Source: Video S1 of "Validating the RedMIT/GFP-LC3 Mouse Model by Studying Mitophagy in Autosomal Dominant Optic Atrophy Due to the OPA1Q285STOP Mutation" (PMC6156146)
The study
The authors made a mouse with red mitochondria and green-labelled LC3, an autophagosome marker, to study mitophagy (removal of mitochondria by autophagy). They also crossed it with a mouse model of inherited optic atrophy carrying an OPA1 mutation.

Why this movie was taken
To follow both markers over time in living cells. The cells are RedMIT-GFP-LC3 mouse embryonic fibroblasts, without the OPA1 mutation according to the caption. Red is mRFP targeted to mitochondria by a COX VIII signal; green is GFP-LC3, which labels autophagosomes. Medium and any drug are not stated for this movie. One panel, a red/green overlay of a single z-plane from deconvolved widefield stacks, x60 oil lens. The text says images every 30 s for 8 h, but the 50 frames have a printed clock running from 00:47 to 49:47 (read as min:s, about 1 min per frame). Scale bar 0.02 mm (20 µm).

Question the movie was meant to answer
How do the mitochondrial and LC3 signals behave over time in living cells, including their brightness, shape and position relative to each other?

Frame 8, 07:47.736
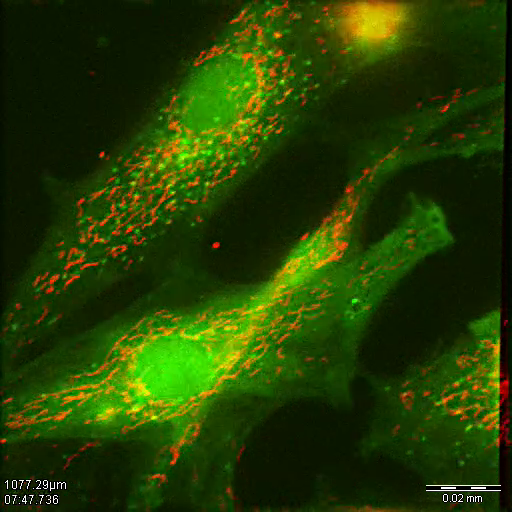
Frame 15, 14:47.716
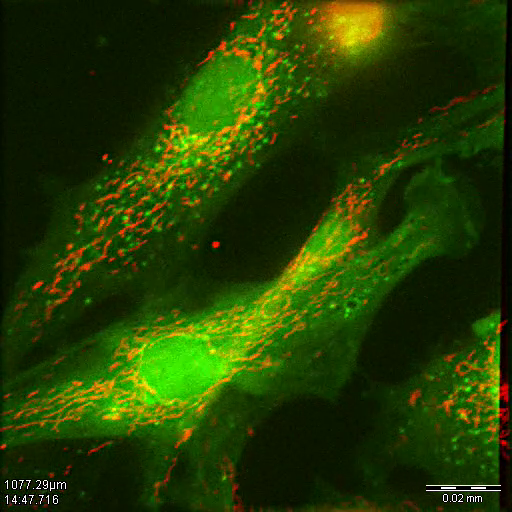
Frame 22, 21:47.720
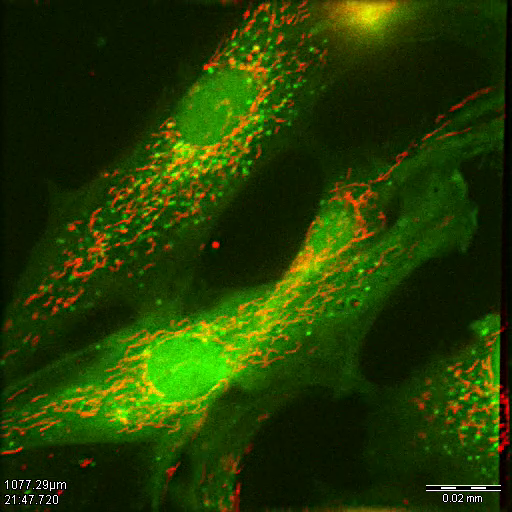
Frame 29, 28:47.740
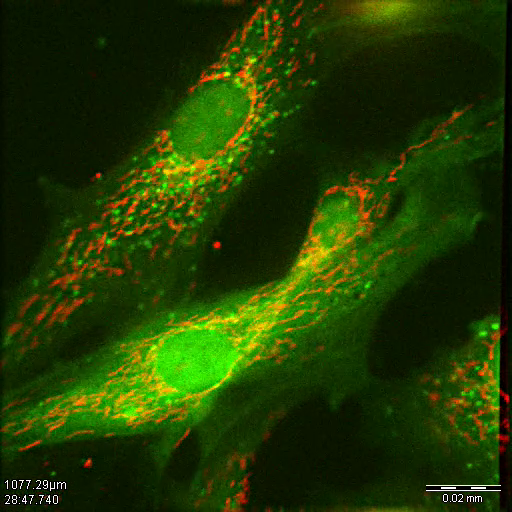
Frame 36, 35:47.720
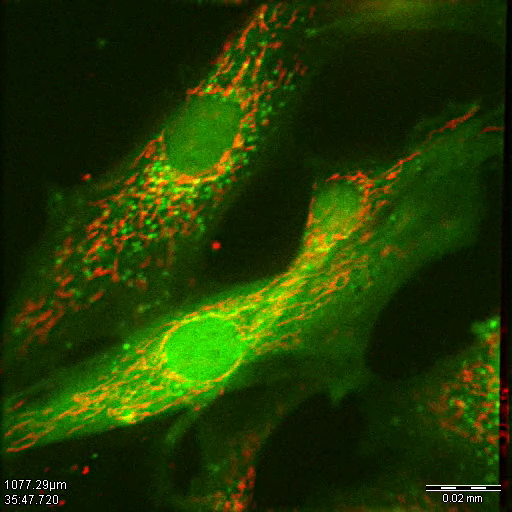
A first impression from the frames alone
LC3 rings a probable macropinosome, leaves it, and the vacuole then shrinks. Seen: a dark vacuole moves inward from the ruffles. LC3 puncta beside it give way to a nearly complete rim at about 18-22 min, the rim fades by 28:47, and the vacuole is only a small spot by 35:47. A mitochondrial piece crosses the lumen and returns with its mRFP. Known: LC3 can be conjugated directly to single-membrane compartments. Inference: the order (ring, loss of ring, shrinkage) suggests a maturation step on an endocytic vacuole in cells with no stated drug. If so, some LC3-mitochondrion contacts in this reporter mouse are not mitophagy. Autophagosomes crowding around the vacuole are the main alternative.

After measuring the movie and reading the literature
Autophagy marker leaves one vacuole; no later shrinkage
In one mouse fibroblast, a dark vacuole about 2 µm wide already carries a green LC3 rim when filming starts, keeps it for about 22 minutes, loses it over about five minutes, and then stays about the same size.

This is one vacuole in one fibroblast in one movie, with no marker of its identity. Two parts of the first reader's sequence failed when measured. The LC3 rim does not assemble at 18-22 min: it is there in frame 1, covers 11 of 12 sectors in frames 3-5, and is no stronger at 18-22 than in frames 6-17. The impression of assembly fits video compression, which smoothed frames 8-12, and bright puncta moving away from a fainter rim. Nor is shrinkage after rim loss detected. The dark core stays at a radius of about 0.9-1.0 µm and lasts to the final frame; the method recovers an imposed 20% shrinkage. A second measure, the disc fit, allows a small fall. A vacuole without its bright border looks smaller by eye.

The loss of the rim is the solid finding. It falls from 0.38 to 0.13 above cytosol between frames 18-22 and 27-32, with its midpoint at frame 24. The lumen stays equally dark and nearby mitochondria stay sharp. Blurring earlier frames enough to weaken the rim that much fills in the lumen, which did not happen. Against this, local green contrast drops by 12-14%, so a slight focal shift is not fully excluded. Of 122 tracked dark holes, only this one is rimmed in more than six frames.

A mitochondrion overlaps the lumen three times and leaves with its red signal intact, most likely passing above or below.

The best explanation is an endocytic vacuole with LC3 on a single membrane, later removed (about 45%). The dark lumen argues against enclosed cytosol. Membrane type, entry from the ruffle and the mechanism of removal are all untested. Crowded autophagosomes, a giant autophagosome maturing, and a lipid droplet remain possible.

The source paper uses the video only to show that mitophagy can be followed; neither the retrieved text nor Figures 1-4 and S2 describe the event. Figure 3 shows fixed LC3 rings, some with dark lumens, called autophagosomes. The nearest paper, PMC5813257, shows GFP-LC3 on dextran-filled macropinosomes in mouse fibroblasts. LC3 coats on endocytic vacuoles (PMC7469629), gain and loss on bacterial vacuoles (PMC11731705) and removal from phagosomes (PMC7940406) are also published. What remains new is one timed loss without measured volume change. The caution about mitophagy scoring is reasonable but untested here. A dextran pulse with z-stacks in several cells would decide the identity.

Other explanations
1. Autophagosomes or phagophores crowded on the vacuole, about 22%. For: puncta reach 2-2.7x background in single 30° sectors and sit beside it through frame 18. Against: fairly even rim in 11 of 12 sectors in frames 3-5 and 10-11 of 12 in frames 17, 19 and 20. Resolution does not exclude it.
2. A very large canonical autophagosome becoming an autolysosome, about 17%. LC3 leaves these too, and Figure 3 shows LC3 rings with dark lumens in these cells. Against: rim diameter about 3.8 µm versus at most about 2.4 µm in Figure 3, read by eye against its bar; lumen darker than cytosol from the start.
3. LC3 on a lipid droplet, about 7%. Also round and dark; no lipid stain.
4. Cytosolic thickness, deconvolution overshoot or a focal shift, about 9%. For: local green contrast falls 12-14% by frames 23-32, and defocus is clear after about frame 34. Against: unchanged lumen and nearby mitochondria, and other holes lack a rim. A small axial shift of this organelle alone is not fully excluded.
Mitochondrion: passing above or below the vacuole is far likelier than entry.

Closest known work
NEAREST, PMC5813257 (opened by passages): GFP-LC3 on dextran-labelled new macropinosomes and on phagosomes in mouse embryonic fibroblasts, needing the ATG16L1 WD40 domain and not its FIP200-binding region. Same cell type, reporter and suspected organelle. Differs: serum starvation then PDGF, dextran identification; the passages read give no timing of LC3 loss. LEFT AS NEW: only a timed rim loss without measured volume change, on one unidentified vacuole.
PMC7469629 (opened by passages): LC3 coats endocytic vacuoles in GFP-LC3 mouse pancreatic cells about 20 min after formation; the coated proportion is smaller at 150-180 min than at 60 min. Different cell and stimulus.
PMC11731705 (opened by passages): time-lapse of GFP-LC3 on bacterial vacuoles in macrophages; about 70% gain LC3, lost in about 40% of those. Same gain-and-loss behaviour; infected vacuoles.
PMC7940406 (opened by passages): ATG4B releases LC3 from macrophage phagosomes unless oxidised. A possible mechanism, untested here.
Abstracts only: PMC9082624, V-ATPase-ATG16L1; PMC8567314, ATG4D and LC3 recycling; PMC9203271, macropinosome shrinkage by ion efflux.

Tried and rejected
Rim formation at 18-22 min: rejected, rim present from frame 1. Shrinkage after rim loss: not found by half-depth area; the disc fit allows a small fall; synthetic shrinkage was detected. Fixed-threshold area (<0.9 of background) rises from 54 to 72 px at rim loss as the rim no longer counters the background slope, so it was not used for size. Defocus and ringing as causes of rim loss: judged unlikely for frames 22-32 by synthetic blur, nearby mitochondria and other holes. After about frame 34 focus does fall (top LC3 punctum 67 to 24 between frames 34 and 37), so late absence of green means little. A second rimmed vacuole: searched for in the whole field; no comparable track. Entry of the mitochondrion: unproven in one z-plane.

